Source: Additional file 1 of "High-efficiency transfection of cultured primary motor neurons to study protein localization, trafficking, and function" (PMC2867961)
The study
The authors use magnetic nanobeads to deliver plasmids into motor neurons isolated from E13.5 C57BL6 mouse embryos, and apply the method to Smn, the mouse version of the protein deficient in spinal muscular atrophy.

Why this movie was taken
It is the live-imaging part of the work on where Smn is found in motor neurons. The cells express Smn fused to the red fluorescent protein mCherry (shown in grey; brighter means more fusion protein). About 24 h after transfection they were kept for 30 min in plain medium, then stimulated for 15 min with 100 µM 8-Bromo-cAMP in imaging medium. Widefield epifluorescence, one channel. The frame has two side-by-side panels that appear to show the same field; the paper does not explain this layout. The paper does not say which end of the process leads to the cell body or growth cone in this file, nor whether it is the cell in its still figure. No clock or scale bar is visible; frame interval and scale are not stated.

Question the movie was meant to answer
How does Smn-mCherry signal behave over time in the axon of a living motor neuron?

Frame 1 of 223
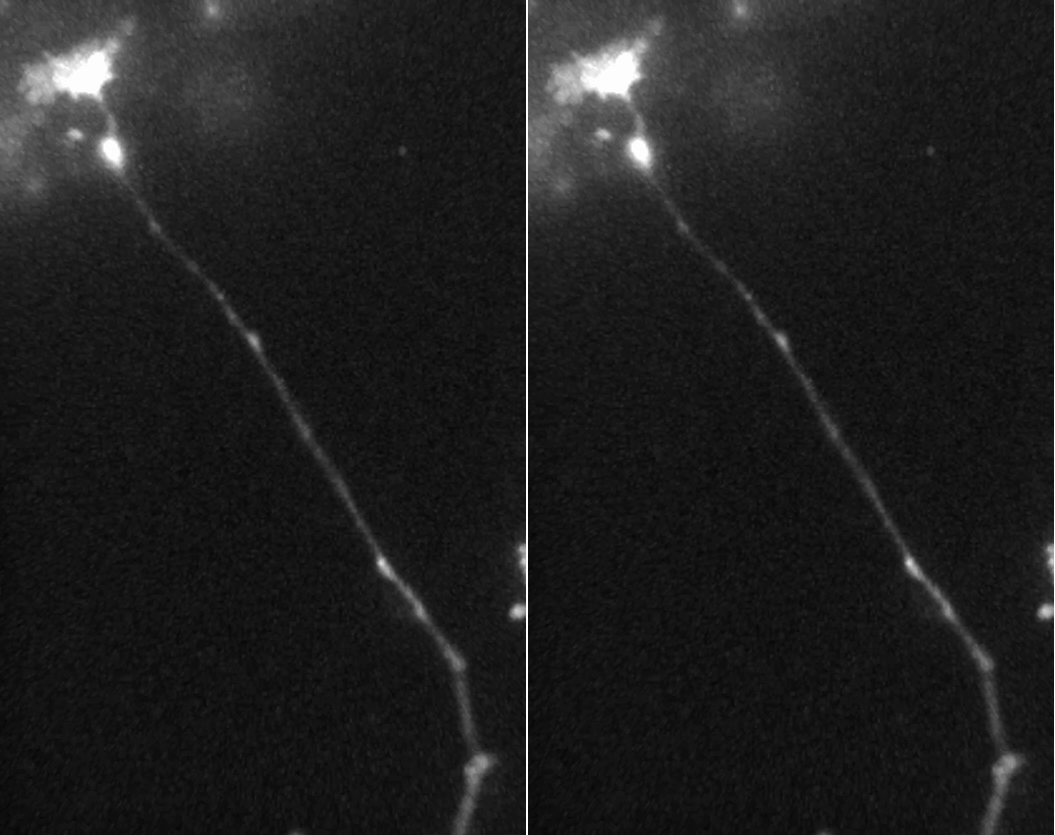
A cultured mouse motor neuron is carrying Smn-mCherry along a single slender neurite, presumably its axon. Smn normally works with Gemin proteins in the cell body, assembling the snRNPs needed for splicing. In other neuronal work it also occurs in axonal granules that move in both directions on the cytoskeleton and associate with RNA-binding proteins and mRNAs such as β-actin, which may be why axons suffer when Smn is scarce. The cell-permeable cAMP analogue can activate PKA and favour axon growth, but without an unstimulated comparison here, its effect cannot be isolated.

At the start, the neurite holds a faint, continuous Smn-mCherry signal, probably a diffuse pool, with brighter spots strung along it. These could be Smn granules or simply varicosities containing more cytoplasm; sustained movement would favour transported cargo. The protein is far more concentrated in an irregular, spiky mass at one end and in an oval swelling just beside it. The mass could be a growth cone or a cell body, and the surrounding out-of-focus glow does not settle which, so transport direction cannot yet be called anterograde or retrograde. Overexpression may also fill sites that native Smn occupies sparsely. One frame gives only distribution; motion remains to be tested.

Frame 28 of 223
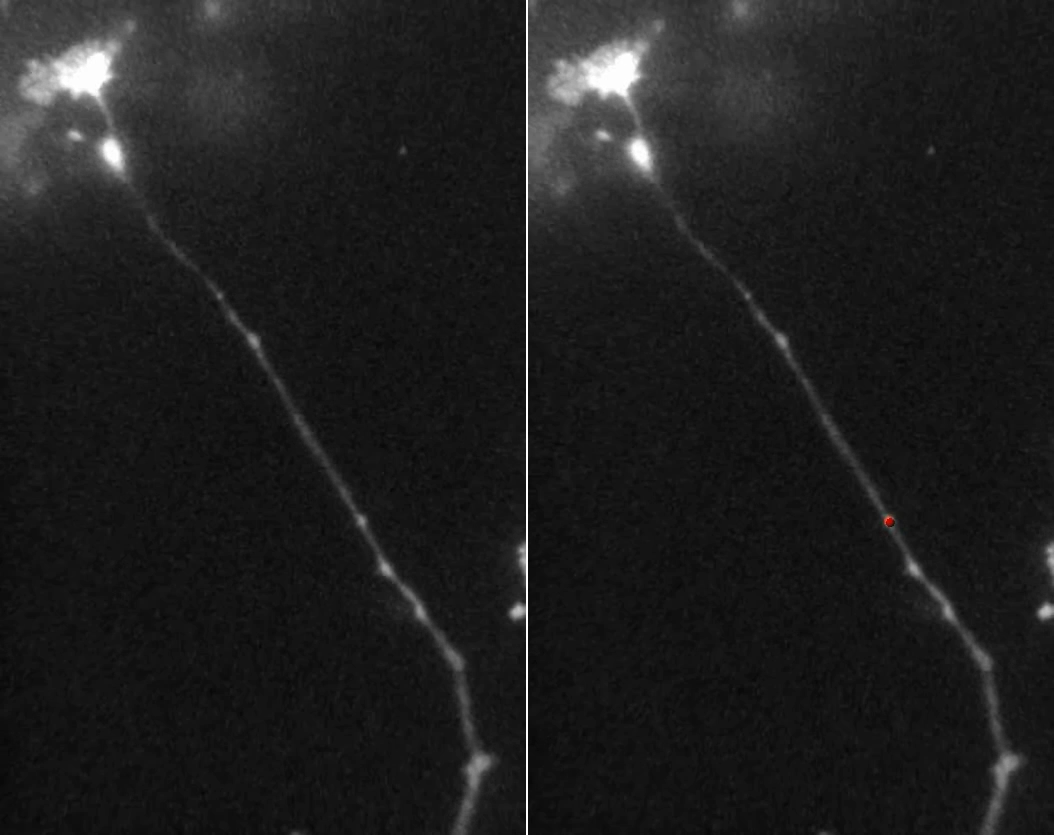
A discrete package of Smn-mCherry has left a bright swelling on the axon and is travelling along the shaft toward the intensely labelled mass. It emerges by about frame 10, slows to a near-pause from about frame 19 to 26, then advances again, without visibly reversing. The unmarked panel shows the granule itself; the overlaid dot in the other appears to be the authors' tracking mark. The swelling looks dimmer afterward, so part of its signal was probably this cargo, resting there or passing through.

Keeping its compact form and moving one way favours motor-driven transport, probably along microtubules, over diffusion, though one short run cannot prove it. The pause may reflect motor detachment or a transient tether. Axonal microtubules mostly point plus-end outward, so the motor would be a kinesin if the mass is a growth cone, or dynein if it is the soma. Most other bright sites stay put, as expected for varicosities or docked Smn. One much fainter, more diffuse accumulation nearer the mass also creeps toward it, mainly after about frame 16, so the granule may not be the only mobile pool. Whether mRNA rides with this granule is not shown.

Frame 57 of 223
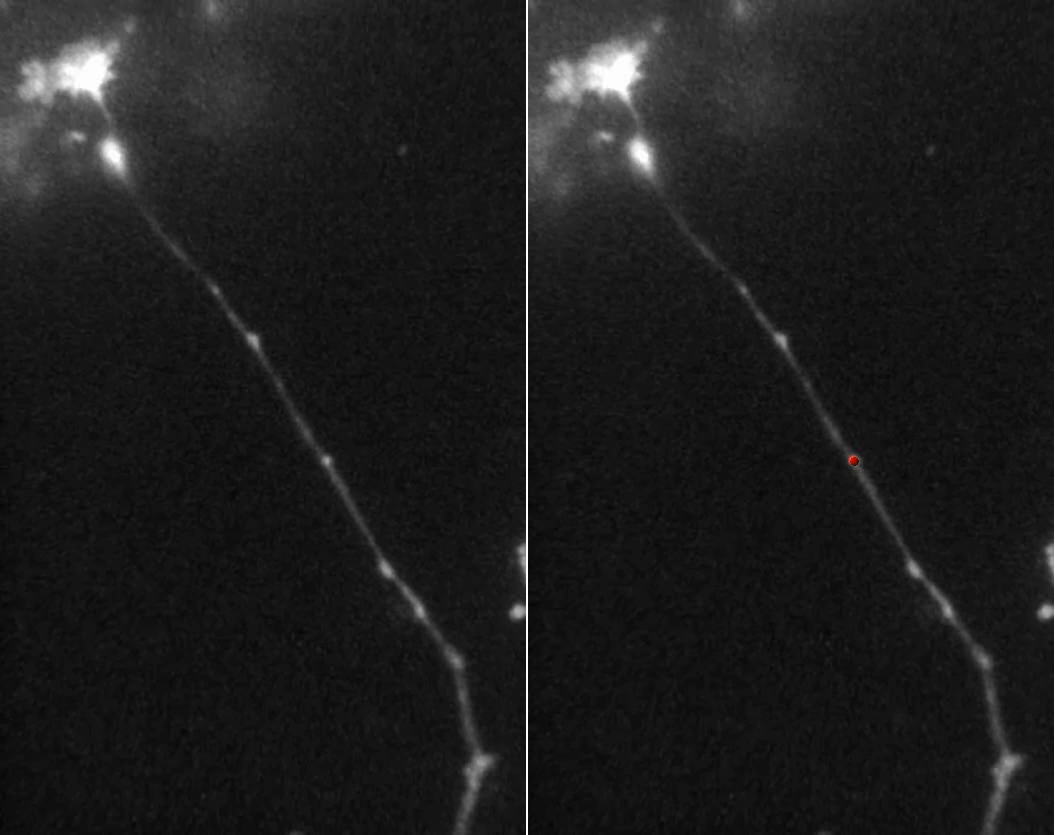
The Smn-mCherry granule continues toward the bright mass, now running through the thin shaft between two stationary swellings and reaching roughly halfway between them. Because those swellings hold position, the granule is moving within the axon rather than being carried by stretch or drift of the whole process.

It advances clearly up to about frame 38, slows for a few frames, moves on from about 43 to 52, then slows again, with no visible reversal. This second stretch of one-way travel strengthens the case for motor transport over diffusion. The slow phases fall on plain shaft, so the cargo need not enter a swelling to slow; motors may be detaching and rebinding, or opposing motors may briefly compete.

The granule stays compact, as expected for a bound complex. It could equally be an organelle carrying Smn, or a degradative vesicle, since mCherry tolerates acid and can outlast its fusion partner there.

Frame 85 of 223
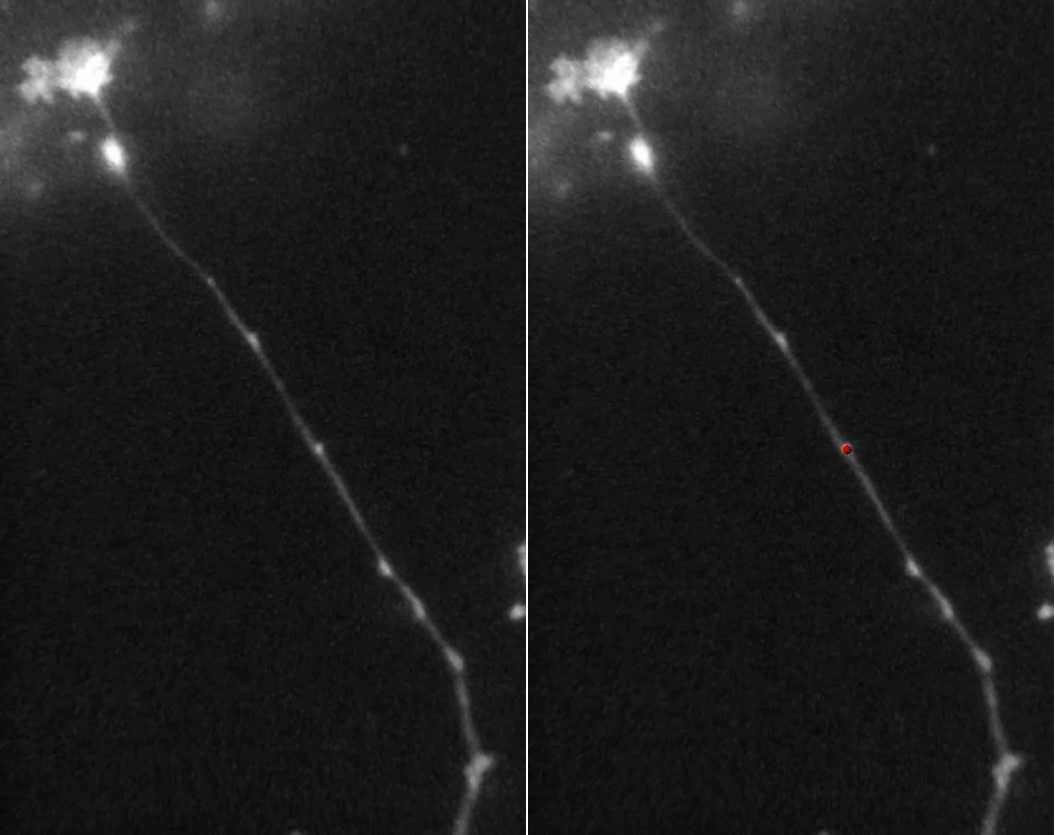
The Smn-mCherry granule has dropped into a much slower phase. It creeps a short way toward the bright mass until about frame 71, then almost stalls on plain shaft, still short of the next swelling. With no clear reversal, it is not wandering freely, but this small displacement is weaker evidence for motor drive than its earlier runs. Probably few motors are engaged, opposing motors are nearly balanced, or the cargo is tethered to the cytoskeleton.

A second, fainter Smn-mCherry spot, beyond that swelling, also shifts slightly toward the mass and slows at about the same time. The swelling between the two barely moves, so drift of the whole axon does not explain both. However, the thin shaft around the fainter spot bends slightly, so local axon movement may contribute there. Similar slowing in two spots could reflect a shared condition of the axon or simply coincidence; it cannot be assigned to cAMP.

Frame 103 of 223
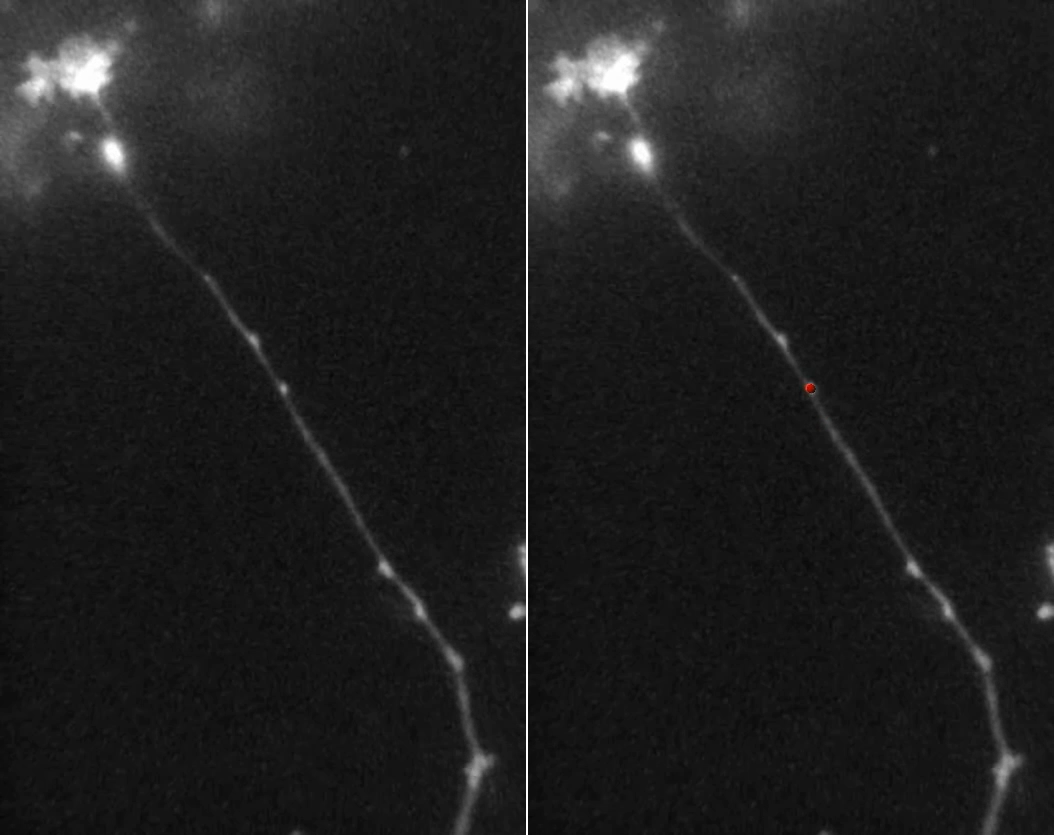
The Smn-mCherry granule escapes its near-stall and resumes travel in the same direction. It creeps until about frame 91, then covers more ground in each successive stretch, ending about a fifth of the inter-swelling distance short of the next stationary swelling. Keeping its heading through another slow phase strengthens the case for a persistently biased motor over diffusion, and shows that the cargo had not docked permanently.

Single motors reach full speed within milliseconds in other work, so a build-up spread over many frames probably reflects a changing balance: more motors engaging, opposing motors letting go, a tether yielding, or brief pauses becoming rarer. These frames cannot separate those options.

A second, much fainter and more diffuse Smn-mCherry accumulation, lying between the fainter spot and the large oval swelling, also sets off toward the mass from about frame 85 after a long rest. The fainter spot between the two movers barely shifts, and the swelling holds still, so stretch or drift of the whole axon is an unlikely cause. The near-simultaneous restarts could reflect a shared change in the axon or chance, while the stationary sites show that any such change does not mobilise all Smn. Nothing here links the restart to cAMP.

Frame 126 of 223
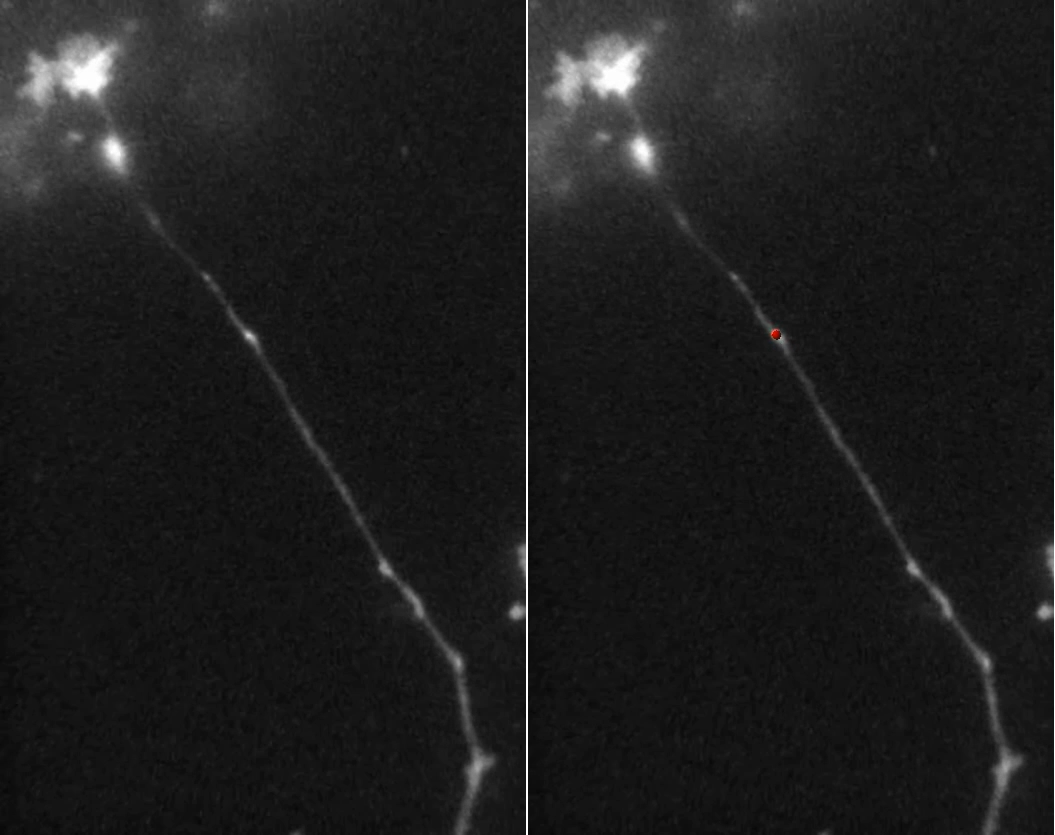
The Smn-mCherry granule reaches the next stationary swelling and begins to pass through it, showing that this site is not an immediate barrier to the cargo. It advances fairly evenly until about frame 115, then hesitates at the near edge until about frame 121, when the two signals merge into one brighter spot. It then moves in, and by frame 126 the tracked position lies just on the far side of the swelling's centre.

The brightening is about what overlap of two pools would give, so it need not mean that new Smn was recruited or that they fused. The hesitation probably reflects local crowding, altered microtubule spacing or brief contact with docked material. Since earlier slowdowns occurred on plain shaft, though, it could also be chance. While the signals overlap, the granule's exact position is less certain; a compact spot emerging on the far side would favour transit over capture, although resident material could also be what leaves. The fainter spot ahead barely shifts.

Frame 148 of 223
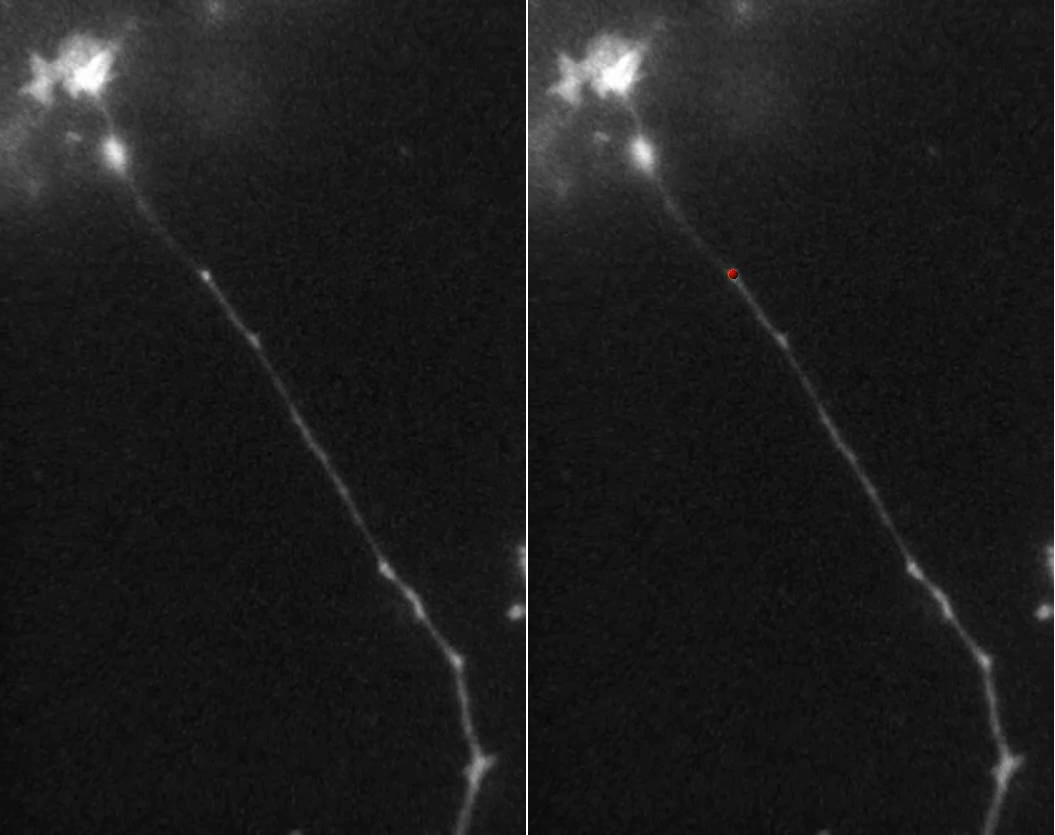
A compact Smn-mCherry granule leaves the far side of the swelling and travels on toward the bright mass, so the cargo most likely passed through. The swelling remains in place once the two separate, by about frame 133, but it is now about a third dimmer than before the granule arrived, whereas the swelling where the granule started dims far less. The visit therefore coincides with a real loss of Smn from this site. The granule looks brighter just after leaving and fades again by about frame 141, which would fit resident Smn being swept out with it and then shed or spread along the shaft. A docked packet leaving in place of the arriving one is also possible, since their identities cannot be followed through the overlap. What remains in the swelling is probably more firmly docked Smn or the volume of a varicosity.

The granule advances at a fairly steady pace throughout, without visible pause or reversal. Continuing in one direction beyond an obstacle further favours processive motor transport.

By frame 148 the granule has caught up with the fainter spot, which barely moved, and their signals merge into one brighter point. Neighbouring Smn pools thus differ in mobility within the same stretch of axon; whether this is passing or docking is still open.

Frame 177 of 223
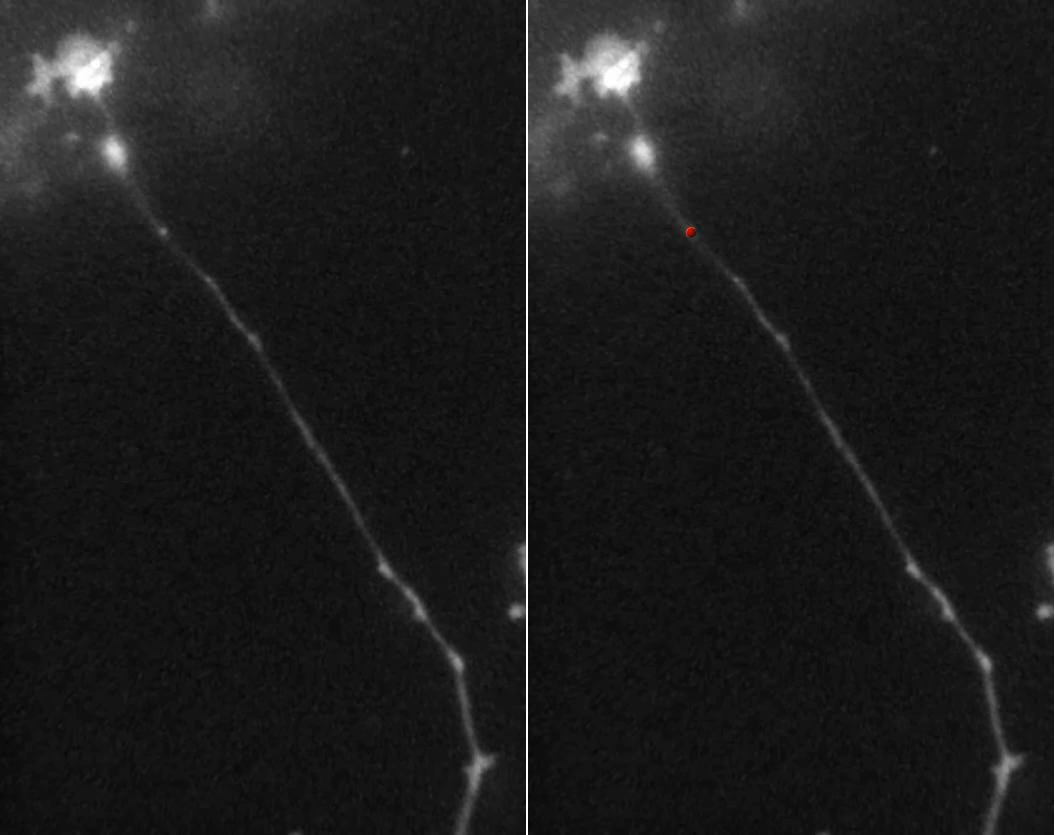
The Smn-mCherry granule passes the fainter spot and continues toward the bright mass, so their merger was an encounter, not docking. By about frame 153 the granule has separated and the fainter spot remains behind almost in place. The combined brightness falls to two weaker points, as overlap would predict, although a small exchange of Smn cannot be excluded. Having now passed two nearly stationary Smn sites, this cargo is evidently mobile in a way its neighbours are not, probably because it has active motors while they are anchored or are simply local widenings of the axon.

The granule advances steadily until about frame 163, then creeps and nearly stalls by frames 172 to 177, on thin shaft short of the large oval swelling. The tiny backward shift at the end is within tracking error and is not a reversal. The new pause again fits motor detachment, opposing motors or a tether. The granule looks fainter here, but bleaching or defocus could explain that as well as cargo loss.

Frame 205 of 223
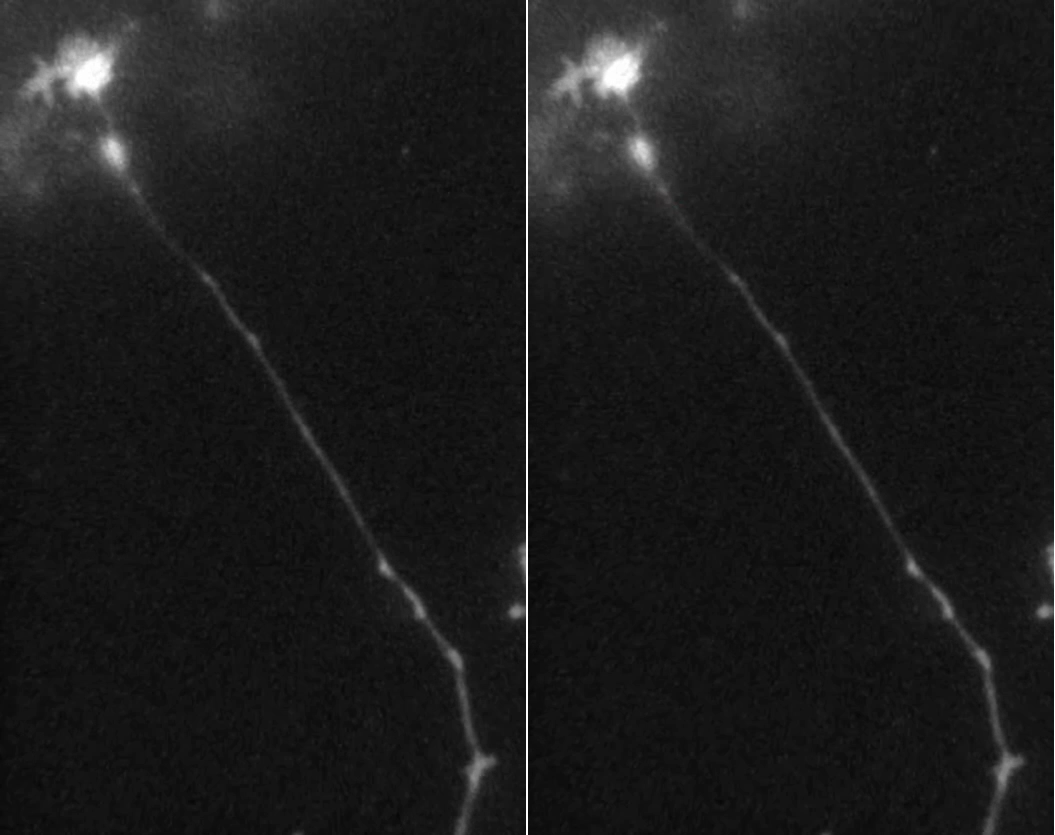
The Smn-mCherry granule breaks out of its stall and makes another run toward the bright mass, reaching the approach to the large oval swelling. It barely moves until about frame 187, advances clearly to about 196, slows briefly between about 197 and 201, then moves on again. The authors' mark is gone after frame 197, but the granule itself remains a faint, compact spot on the shaft and by frame 205 sits just outside the swelling's near edge. It is therefore still a discrete cargo on the approach, although its entry into the swelling is not yet shown. Its weaker signal could come from bleaching, defocus or partial loss of cargo.

Resuming in the same direction after a long halt again fits reversible motor engagement or release from a tether.

The mass also changes outline, its side projections thinning and shifting while its brightest part becomes more compact. Such remodelling leans toward a growth cone, hence anterograde, probably kinesin-driven transport, but a focus change could contribute and a cell body remains possible.

